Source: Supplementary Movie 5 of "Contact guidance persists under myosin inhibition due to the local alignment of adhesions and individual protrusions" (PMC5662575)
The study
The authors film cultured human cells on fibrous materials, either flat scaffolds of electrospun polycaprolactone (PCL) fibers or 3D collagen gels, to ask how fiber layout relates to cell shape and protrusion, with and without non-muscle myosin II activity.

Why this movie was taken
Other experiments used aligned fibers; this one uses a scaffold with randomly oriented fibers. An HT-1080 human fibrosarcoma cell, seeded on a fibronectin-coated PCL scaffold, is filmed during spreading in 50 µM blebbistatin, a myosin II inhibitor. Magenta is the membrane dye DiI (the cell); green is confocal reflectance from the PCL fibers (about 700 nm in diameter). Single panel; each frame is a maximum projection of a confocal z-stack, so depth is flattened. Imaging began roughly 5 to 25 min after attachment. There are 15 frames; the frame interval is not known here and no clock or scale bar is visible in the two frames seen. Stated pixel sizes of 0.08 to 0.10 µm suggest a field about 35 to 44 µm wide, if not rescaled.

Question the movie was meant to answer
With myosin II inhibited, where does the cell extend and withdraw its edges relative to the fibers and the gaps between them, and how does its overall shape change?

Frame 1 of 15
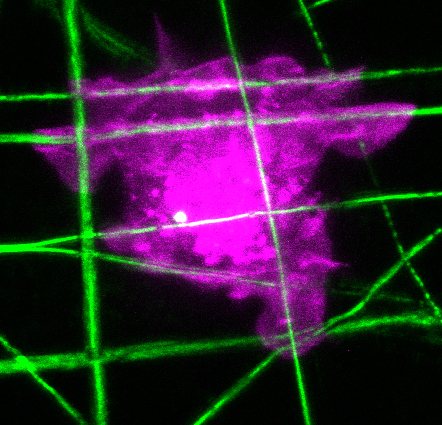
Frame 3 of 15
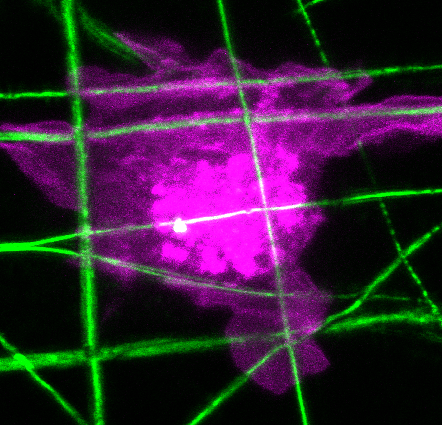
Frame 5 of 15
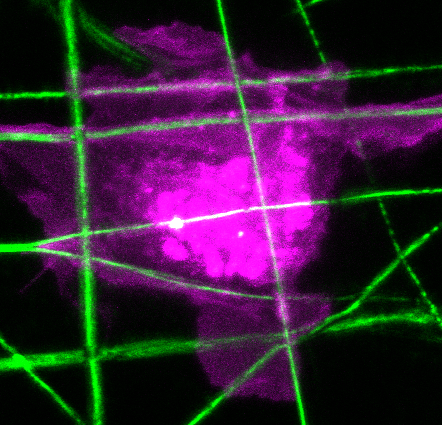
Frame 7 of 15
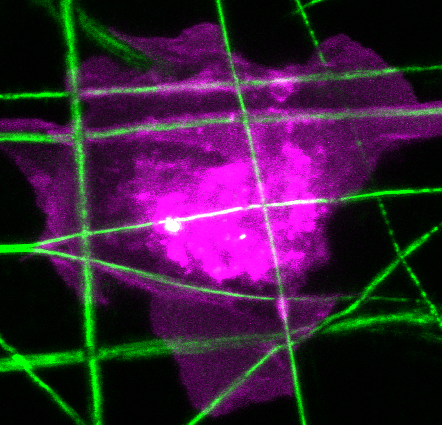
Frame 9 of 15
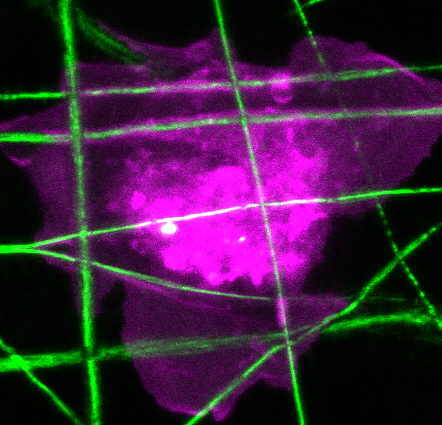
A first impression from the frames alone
The two fibers flanking the cell body move apart with myosin II inhibited. Frames: the slack fiber bows away from the dense body, mostly by frame 3, and stays bowed. The central fiber shifts slightly the opposite way, mostly around frames 5-8, while thick fibers show only a shared field drift. In frame 1 small DiI-rich blobs lie beyond the slack fiber; by frame 2 the fiber has moved out and they are gone. Known: cells usually draw compliant fibers inward by actomyosin traction. Inference: the body may wedge the fibers apart as it settles, or sheets growing beyond each fiber may drag it outward. The slack fiber moves before the large lower sheet forms, which slightly favors wedging. Force on matrix without full myosin II activity would be notable.

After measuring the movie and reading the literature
Loose scaffold fiber shifts outward under one cell
In one filmed cancer cell spreading with its myosin II motor blocked, a loosely held plastic fiber slid about 1.4 micrometres away from the cell center and a second fiber about 0.6 micrometres the other way; whether the cell pushed, dragged or let go of them, or the fiber moved on its own, was not tested.

The deciding tests are missing: there is no rest shape after detachment, no loose cell-free fiber, no untreated cell on this scaffold, and the stack is flattened. What follows is one cell in one movie.

The cell, spreading in blebbistatin, sits over two thin fibers that fork from one bundle. The first reader saw them move apart, and they do. After registration on the thick and top fibers (spread at most 1.2 px), the slack lower fiber moves outward 10.7 px in the first interval and reaches 17-18.6 px by frames 6-8, then stays. At 2 min per frame and about 0.08 um/px, judged from the Fig. 6 bar, that is about 1.4 um, over half of it in two minutes. It mostly translates; its bow rises only from 3 to about 5.5 px. The central fiber moves about 7 px the other way by frame 9, then partly returns. Well-tracked neighbors move about 3 px or less, although the lower thick fiber was traced poorly and focus along the slack fiber changes.

Cause is untested. Wedging fares poorly: the central fiber crosses the dense body, and the gap between body and slack fiber widens from about 2 to 15-16 px as the fiber moves. The argument that the fiber moves before the lower sheet forms is weak, since a tongue of sheet exists in frame 1 and more than doubles by frame 3. Sheet drag fits the late left-side motion, yet none of four step correlations between slack displacement and sheet area was significant. The central fiber does follow the upper-right lobe (rho 0.62, p=0.019, n=14), but that region was chosen after looking. A large first step that decays fits equally with release of a fiber held inward. Passive settling is not excluded.

It did not clearly repeat. In Movies 3 and 4, 90% of confident fiber tiles stay within 1 px while the same test finds the Movie 5 shift, but untreated Movie 3 has one row of tiles with a consistent 4-5 px residual that was not followed up. The scaffolds differ, so drug dependence is untested.

The paper does not mention the shift, although Fig. 6 shows it. It calls aligned PCL stiff enough to prevent nearly all reorganization. Outward fiber displacement without myosin II is already known for invadopodia on collagen. What remains is a real, unremarked, single-cell event of a known kind: a caution that individual PCL fibers can be loose.

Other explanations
(1) The body wedges the fibers apart, about 15%. For: opposite directions; dense area between the fibers grows from 5,419 to 8,394 px. Against: the gap from dense body to slack fiber opens from about 2 px to 15-16 px (frames 3-5) while the fiber moves out; when the gap narrows to 8 px by frame 13 the fiber's right part does not move further out; the central fiber crosses the body. Contact hidden in depth is not excluded. (2) Passive settling, tilt or focus change of a loose fiber, about 20%. For: focus changes along the slack fiber (double line early, right half fading late), and there is no loose cell-free fiber in view to compare. Against: other fibers mostly hold within about 3 px and the lateral shift is about two fiber widths. (3) Field drift or tracking artefact, under 2%: excluded by registration and overlay. (4) Residual myosin II activity: not testable, and compatible with the leading account.

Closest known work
Nearest, PMC6814785 (passages read): MDA-MB-231 invadopodia push collagen fibers outward by actin polymerization, at 0.16 um/min radially, unaffected by para-nitro-blebbistatin or Y-27632. Same: outward fiber movement under myosin II inhibition. Differs: collagen, invadopodia, MT1-MMP, mechanism tested. What is left as new: only that one loose electrospun PCL fiber moved under one blebbistatin-treated spreading cell, cause unknown. PMC11090405 (passages read): blebbistatin-treated fibroblasts keep inward, actin-polymerization-driven traction on gels. PMC7374753 (passages read): sheets between suspended fibers deflect neighbors inward; the blebbistatin keyword returned no passage. PMC12307229 (passages read): central actin in dendritic cells pushes surroundings outward. PMC2034605 and PMC5299216 (search abstracts only): lamellipodial force and polymerization-driven retrograde transport.

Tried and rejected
Global drift (corrected; residual too small). Tile-wise 2D matching on Movies 3 and 4 was unreliable on parallel fibers (aperture problem), so replaced by perpendicular profiles with Movie 5 as positive control. Four slack-fiber/sheet-area step correlations, none significant. Slack traces in frames 14-15, the central-fiber point at x=50 and the first slack point at x=60 discarded as tracking failures. Direct wedging by the dense body rejected as the leading account because a gap opens between them.

